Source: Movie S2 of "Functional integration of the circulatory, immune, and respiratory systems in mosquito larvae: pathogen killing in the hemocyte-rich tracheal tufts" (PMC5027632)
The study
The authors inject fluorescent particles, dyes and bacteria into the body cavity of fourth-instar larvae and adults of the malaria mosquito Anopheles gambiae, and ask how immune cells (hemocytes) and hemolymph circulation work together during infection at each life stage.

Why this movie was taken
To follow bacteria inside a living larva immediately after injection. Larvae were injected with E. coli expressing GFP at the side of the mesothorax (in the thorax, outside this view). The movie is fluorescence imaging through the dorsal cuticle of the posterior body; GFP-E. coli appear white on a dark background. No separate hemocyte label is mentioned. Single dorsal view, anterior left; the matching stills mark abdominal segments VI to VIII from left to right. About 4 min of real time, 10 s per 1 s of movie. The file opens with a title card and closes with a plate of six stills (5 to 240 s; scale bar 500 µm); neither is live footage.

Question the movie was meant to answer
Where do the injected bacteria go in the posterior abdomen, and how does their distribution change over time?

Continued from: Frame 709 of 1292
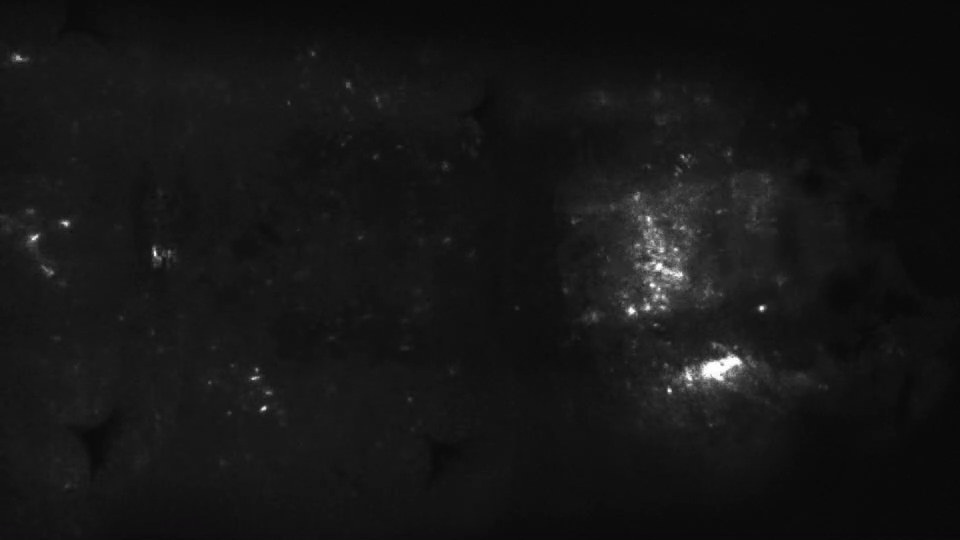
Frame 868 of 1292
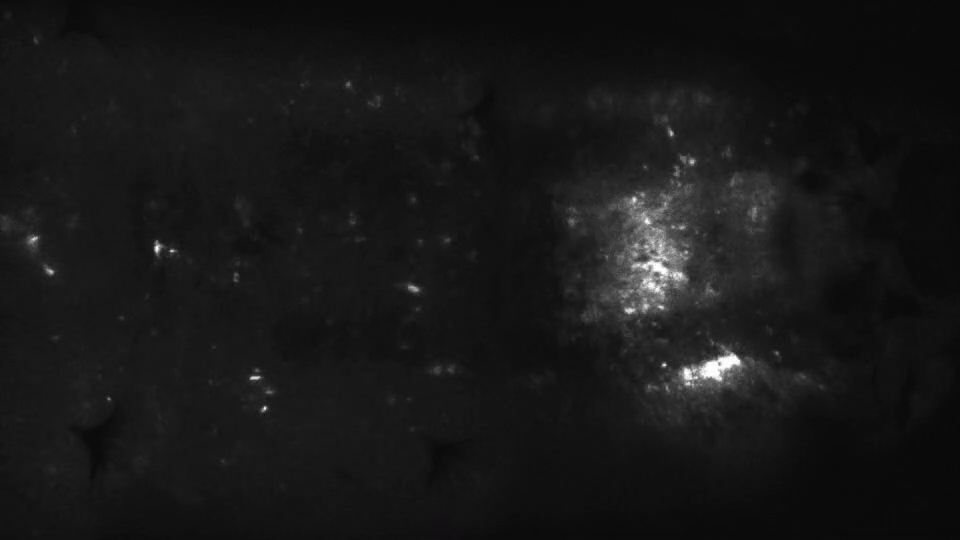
Segment VIII is loading again, so I called the shift to holding too early, at least for the midline tissue. Over roughly 50 seconds the midline band changes little at first, then gains GFP-*E. coli* steadily, and a diffuse glow fills in around its grains. Growth is far too slow to explain this, and engulfment into acidifying compartments would tend to dim GFP. More bacteria are probably collecting at several depths in the tufts, too densely to resolve. A local focus shift could contribute, but the flank mass and the grains in VI and VII stay sharp.

Capture also spreads toward the opposite flank, where a small cluster beside the band holds throughout and another grain lodges late, so some arrivals there are retained. The isolated bright grain behind the band, in place for about 20 seconds, fades and is lost.

In VI and VII, the flank trio and midline clusters mostly persist, as do fine grains toward the opposite flank of VII, and a new patch near the rear of VII lasts across the later moments, consistent with sparse additional capture. One bright grain in the VI cluster, however, dims and disappears by mid-interval after more than a minute in place, while its neighbours stay sharp, so release, breakdown or a slip out of view is possible. A bright grain nearer the midline in rear VII is too recent to call lodged.

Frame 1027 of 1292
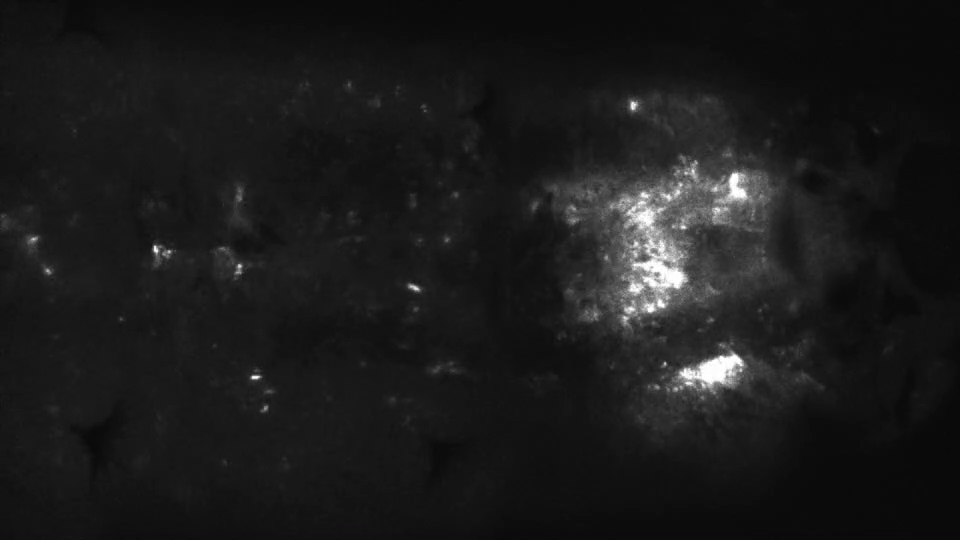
Segment VIII is still capturing bacteria over roughly 50 seconds, with the capture zone now extending toward the opposite flank and tail. The midline band brightens by more than half and its rear edge fuses into a dense clump. A bright GFP-*E. coli* grain lodges behind the band near the start, grows into an L-shaped aggregate within about 25 seconds, then stays; the surrounding patch fills in and links to the band. Growth at an occupied site suggests repeated delivery to an adhesive surface, probably tuft hemocytes, although bacteria sticking to one another could contribute.

The flank mass holds its place and its saturated area grows. The gap between it and the band stays comparatively dim, but it coincides with a strip that was dark before bacteria arrived, probably a tracheal trunk, so it is weak evidence against flooding; the level glow over VI while VIII rises is better. At the rear of the midline tissue, a curved line of bacteria flickers in one place for about 13 seconds before clearing, so it probably traced a tissue or tracheal edge rather than a path of flow.

The opposite-flank grain I called lodged fades within about 25 seconds, so its attachment was doubtful; a new one farther out arrives in the second half and holds for its remaining 15 seconds or so. Near the midline upstream, another cluster builds and persists while the bright grain toward the rear of VII holds, supporting sparse capture there. Engulfment remains unresolved.

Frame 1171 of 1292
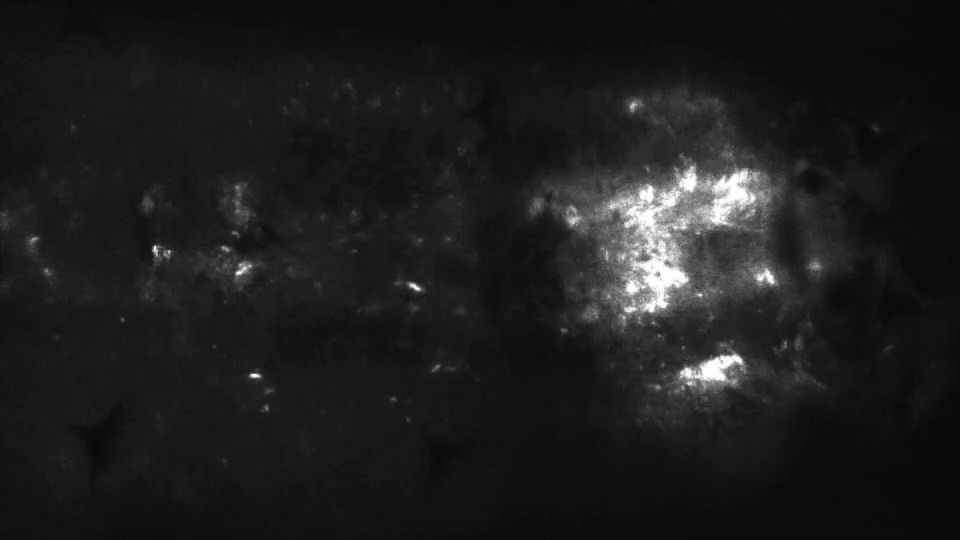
Segment VIII continues to collect GFP-*E. coli* over roughly 45 seconds, now mainly around the established capture zone. A clump forms at the band's edge toward the opposite flank by about mid-interval and then stays. The patch behind the band fills in, and the L-shaped aggregate loses its crisp outline while its site remains occupied. Bacteria there are probably being added, shifted or partly released, so the aggregate itself was less fixed than I implied. Fine grains also persist behind the flank mass, while two bright clumps at the rear of the midline tissue appear only at the end and could still be in transit.

The outer opposite-flank grain holds throughout, though dimmer, supporting attachment. The flank mass keeps its place but its saturated area shrinks by about a third; partial loss, a focus change or GFP quenching after uptake could each explain this.

Upstream, the midline clusters become broader and more granular, and the bright grain in VII holds, consistent with continued sparse capture. The midline tissue gains about another third in brightness while the diffuse glow over VI does not change, so attachment to tuft hemocytes still fits better than pooling. The dim gap beside the flank mass adds little to that case, since a tracheal trunk probably masks it. Engulfment remains unproven.

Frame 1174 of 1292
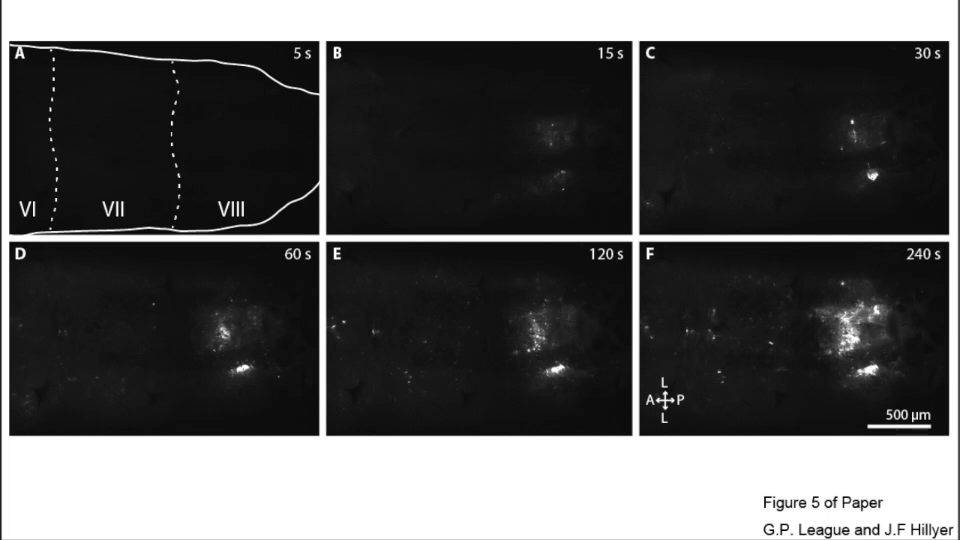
The live recording has ended, so this plate adds no new behavior; it puts times on what the larva already did. Segment VIII shows no clear GFP-*E. coli* at 5 s but has midline and flank patches by 15 s, so bacteria first reach the tail about ten seconds into the series. If the outlined dark view I called undated is the 5 s still, it does capture a moment before arrival. The bright flank focus at 30 s is not yet lasting capture: it matches a moment in the live recording just before that load was swept away, and only the mass seen at 60 s and later stays. The midline tissue gains most of its signal between 120 and 240 s. Sparse grains in VI and VII become clearer from 60 s onward.

The scale bar makes the midline zone roughly half a millimeter across, far larger than one hemocyte, so many cells or extensive tracheal surfaces must be involved.

This sequence supports rapid delivery, an unstable first half-minute, and then sustained capture, strongest in VIII. Tuft hemocytes remain the likely agents, but engulfment still needs cellular evidence.

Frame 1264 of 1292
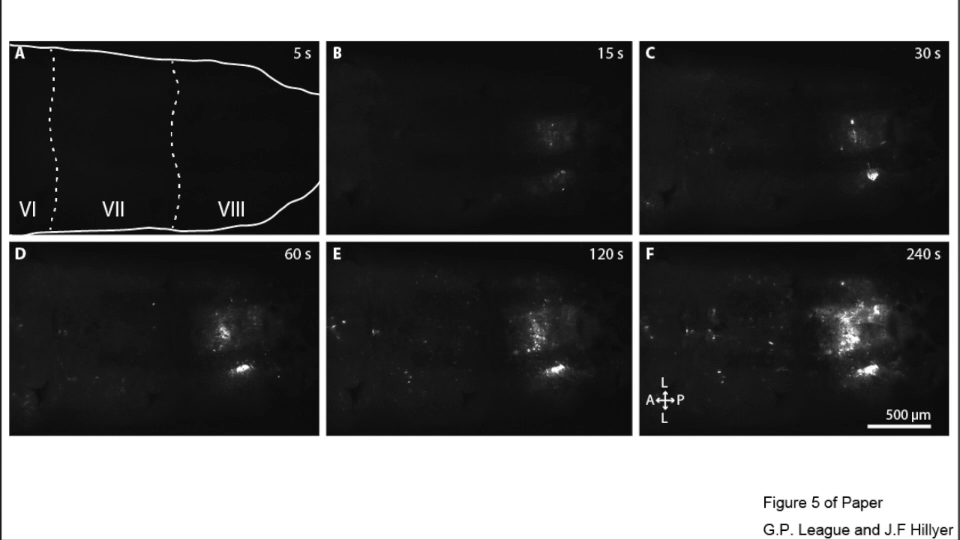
The larva shows no new behavior: the same stills are held on screen, so the unchanged GFP-*E. coli* pattern cannot be counted as longer retention or as a stop in capture after 240 s.

The timed stills do sharpen one point. In segment VII, a small flank group and a cluster nearer the midline occupy matching positions at 120 and 240 s, while the midline tissue of VIII gains much more signal. Tissue upstream therefore probably holds some bacteria for minutes, but at few sites and not always: of three bright grains grouped in VI at 120 s, one is missing at 240 s. The contrast with VIII may thus lie mainly in the number or exposure of capture sites, but these stills cannot exclude a difference in holding strength. Hemocytes clustered on the tracheal tufts, where returning hemolymph approaches the heart, would supply many sites.

The card's "within seconds" is supported for arrival, and early patches form by 15 s; phagocytosis itself still needs evidence that the bacteria are inside hemocytes.

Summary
The larva's open circulation carries bacteria from the injected thorax to the tail, where tissue in segment VIII captures many of them. Other work shows that the larval heart pumps only headward and draws hemolymph in through its posterior openings [PMC6121077], and that hemocytes cluster on the tracheal tufts around those openings [PMC5539753]; neither heart nor hemocytes are visible here.

Segment VIII shows no clear GFP-*E. coli* at 5 s but has midline and flank patches by 15 s, as VI brightens diffusely. Early holding is unstable: most grains appear and vanish within seconds, and the flank patch fills and empties twice, near 20 s and again just after 30 s. A lasting flank mass forms only from about 40 s. The midline tissue builds more slowly, loses part of its bright core at about 70 s, then gains most of its signal between 120 and 240 s. Segments VI and VII acquire sparse grains, clearer from 60 s, many lasting minutes, though some are lost.

Capture probably reflects adhesion to tuft hemocytes, but engulfment is not shown.

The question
The injected bacteria reach segment VIII within about 15 s and accumulate there, first in unstable midline and flank patches, then as a dense flank mass and a broad midline zone. Fewer collect in VI and VII. Distribution thus shifts from mostly passing grains to mostly fixed, growing deposits.

The movie answers the question clearly for arrival and accumulation (frames 361, 550, 868 and 1171; timed stills at 1174 and 1264), and turnover is clearest in 385–391 and the half-minute that follows. It supports capture only partly: sites persist, and VIII keeps gaining while the diffuse glow over VI stays level after about 20 s, which argues against simple pooling. Tracheal snagging remains possible. The dim gap between midline and flank signal is not good evidence, because a dark strip, probably a tracheal trunk, lies there before bacteria arrive. Phagocytosis is not shown, because hemocytes are unlabelled and GFP does not separate bound from engulfed bacteria.

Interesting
1. The flank patch loses two large loads within seconds before it holds a third. Attachment may need time to strengthen, or the first clumps may simply lodge loosely in the flow. The losses are clear in this larva; the cause is uncertain. Labelled hemocytes with inert beads would separate active adhesion from passive lodging.

2. New signal often builds where bacteria already sit, as in the aggregate behind the midline band (frame 1027). Captured bacteria might make a site stickier, through hemocyte activation or bacterial clumping, or flow may simply favour it. I am moderately sure of the growth, unsure of the mechanism. Two differently labelled bacterial doses given in sequence would test it.

3. Many grains in VI and VII persist for minutes, but two bright ones disappear after a little over a minute. Site number probably contributes to the contrast with VIII, while holding strength remains open. Hemocyte labelling with single-grain dwell times would test it, and hemocyte depletion would show whether these cells are needed.

